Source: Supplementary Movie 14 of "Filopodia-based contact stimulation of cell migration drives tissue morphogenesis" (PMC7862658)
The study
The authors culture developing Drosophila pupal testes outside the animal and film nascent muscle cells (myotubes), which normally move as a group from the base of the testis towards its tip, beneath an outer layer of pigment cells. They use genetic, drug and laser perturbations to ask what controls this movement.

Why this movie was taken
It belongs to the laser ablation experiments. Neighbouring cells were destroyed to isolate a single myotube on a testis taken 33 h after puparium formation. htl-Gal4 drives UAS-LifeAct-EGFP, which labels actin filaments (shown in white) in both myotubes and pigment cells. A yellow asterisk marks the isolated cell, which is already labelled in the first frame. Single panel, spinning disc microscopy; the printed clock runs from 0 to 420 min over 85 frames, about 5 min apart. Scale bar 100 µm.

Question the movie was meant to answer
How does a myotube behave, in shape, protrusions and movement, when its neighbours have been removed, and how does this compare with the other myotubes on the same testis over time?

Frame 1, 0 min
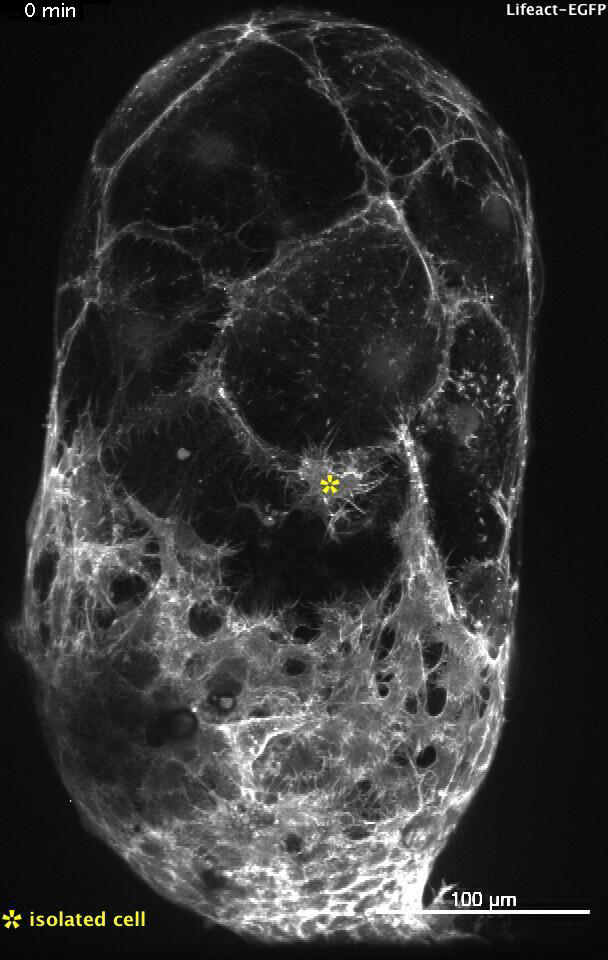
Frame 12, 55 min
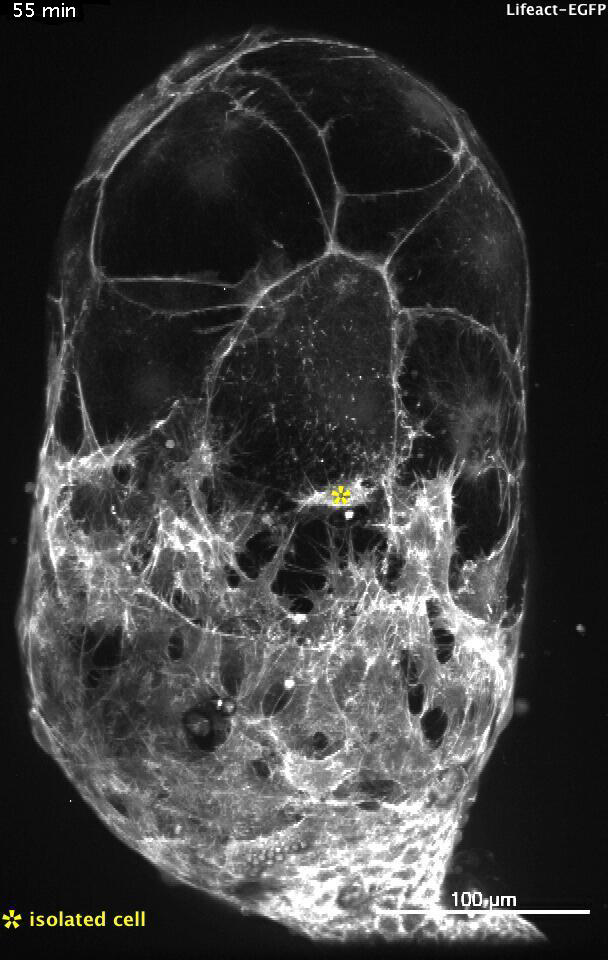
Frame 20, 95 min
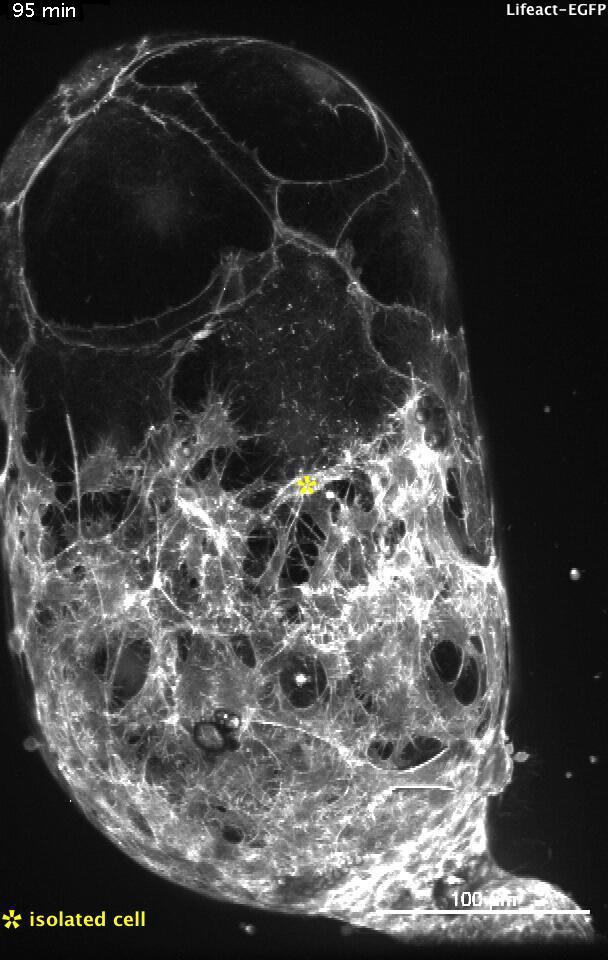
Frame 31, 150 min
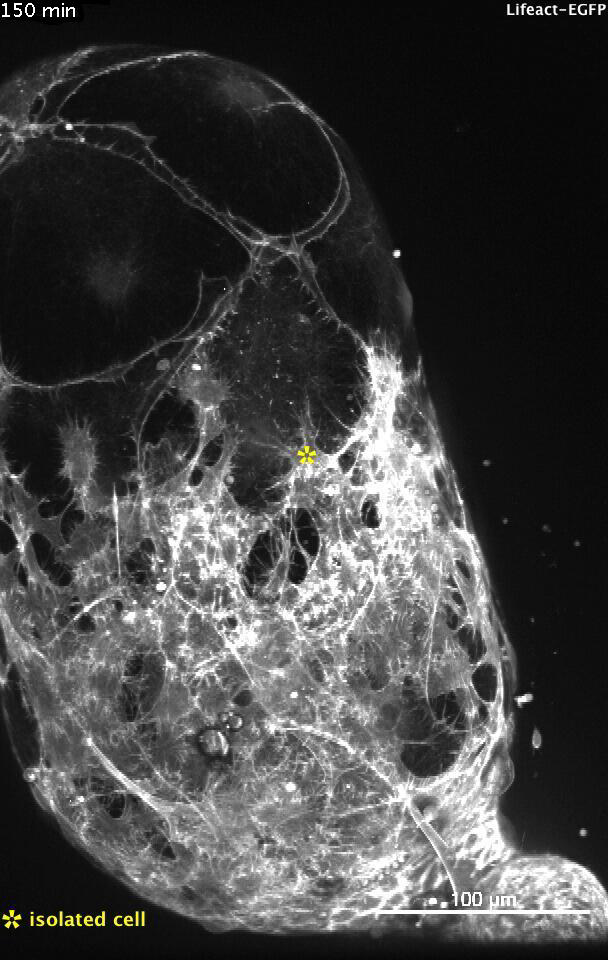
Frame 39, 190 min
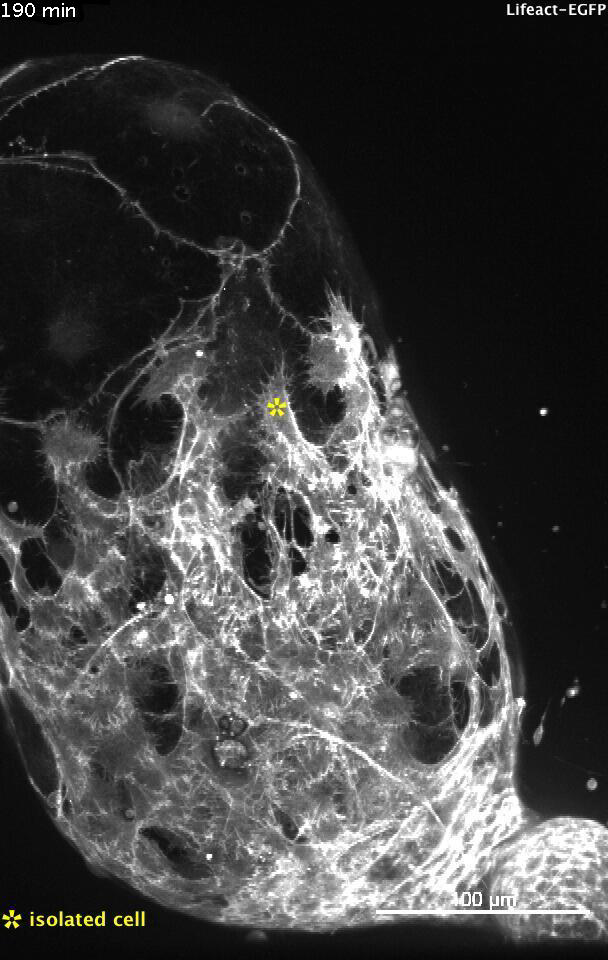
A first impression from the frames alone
Directed advance starts more than an hour after the first renewed contact. Seen: thin strands from cells behind reach the marked myotube by about 45-50 min. It stays within about a cell width of its starting place until roughly 130 min. Then spikes fan into free space and the cell advances. Inference: if contact gives direction, touch by thin strands may not be enough. Contact may have to reach a threshold area, mature, or alter adhesion or actin turnover over tens of minutes. Recovery from laser damage fits the same lag.

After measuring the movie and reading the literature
Isolated muscle cell stops retreating as contact returns
In the one isolated cell filmed, the supposed hour-long wait is largely a measuring effect: the cell slid backwards at first and reversed at about 45 minutes, just as strands from behind reached it, although part of its early forward motion may be carriage by the advancing sheet.

The decisive tests (contact time varied independently, sham laser dose, several cells) cannot be run on this film, and everything below is one cell.

A myotube stripped of its neighbours is touched again by the sheet advancing behind it. The first reader saw strands arrive at 45-50 min and no advance until about 130 min, and suggested that thin contact is not enough or must mature.

The contact time is right, and so is the small net movement: 10 µm by 135 min. But the cell was not standing still. It slid away from the tip, by 9 µm in the raw image and 5-20 µm depending on the drift reference, then turned. A two-line fit places the turn at 44-45 min, bootstrap range 40-49 min, whichever of three drift treatments is used. That coincides with the first strands and cannot be ordered relative to them at 5 min sampling. In the next 30 min it moved 6-10 µm tipward under every reference, its front edge advanced 8 µm, and its spiky rear became smooth and bright. Measured from frame 1, this step only repays the retreat, which creates most of the apparent lag.

Two measurements weigh against a simple fast response. Debris behind the cell kept pace with it, showing no lasting separation until after about 95 min. Sheet patches at the cell's level also moved 5-7 µm in the step in which the cell moved 10 µm. So part of that step may be carriage. Movement clearly beyond the sheet came at 95-135 min and most plainly at 150-175 min, 13 µm against about 2-3 µm, when the fan formed. A pause at 75-95 min is real. By then contact was broad: the filled area behind rose from 0.28 to 0.75 between 45 and 95 min. A weak two-stage version of the first reader's idea therefore survives, untested.

Recovery at a fixed time after the laser is not favoured, since an isolated pair in Movie 15 was not clearly advancing at 170 min (by eye, n = 1).

The paper reports the core behaviour with this cell in Fig. 5c', where the minute labels appear to be frame numbers, so printed times look five-fold short. Backward turn, pause and resumption on contact is published for zebrafish trunk neural crest.

Verdict: contact time and small net movement are seen; onset of tissue-frame advance after more than an hour is not. Cause and mechanism are untested.

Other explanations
1. Contact must mature or reach a threshold area before self-driven advance (first reader). For: movement clearly beyond the sheet is at 95-135 min (10.3 against 1.7-4.8 µm) and above all 150-175 min (13.0 against 1.7-2.7 µm); debris separation. Against: reversal and rear smoothing at 45-55 min while contact is strand-like. About 20%, in a weak two-stage form.
2. Early step is carriage, recoil or pulling by the sheet and lateral cells. For: co-moving patches and debris, sideways flattening. Against: cell outpaces patches by about 3-5 µm and its front advances. About 35% as main cause of the early step; overlaps with rival 1.
3. Recovery from laser damage at a fixed time. Against: cell is spiky and motile from frame 1; isolated pair not clearly advancing at 170 min. No sham dose. About 10%.
4. Testis drift alone. Against: forward under every reference. About 5%.

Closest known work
PMC4893160 (opened) is nearest: after gap ablation in zebrafish trunk neural crest the isolated leader 'repolarized backward and paused', followers advanced through the gap, and it 'only resumed its movement once it had reestablished contact'. Same sequence; different cells, a chain, no lag in the passages read.
PMC7862658 (source, opened): same cell and the contact rule; no timing of onset.
PMC5988567 (opened in passages): neural crest collisions, cell-matrix adhesions begin to go from 30 s after contact and most cells separate within 15 min; separating cells, not rejoining a sheet.
PMC5769643 (opened in passages): testis myotube migration and cadherin-N; no isolation in passages read.
Left as new: only the timing in one cell, and the figure's time labels.

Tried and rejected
Small-template basal vacuole track: wrong object, then about 8 px off. Pigment-junction distance: template slid within the cell. Tracks of neighbouring leader cells: slid off their tips on overlay, discarded, so no leader-to-leader speed comparison; fixed-grid sheet patches used instead. Debris as a fixed marker: kept as evidence against, but it may be carried by the sheet. Literature searches returned no report of an hour-long lag.

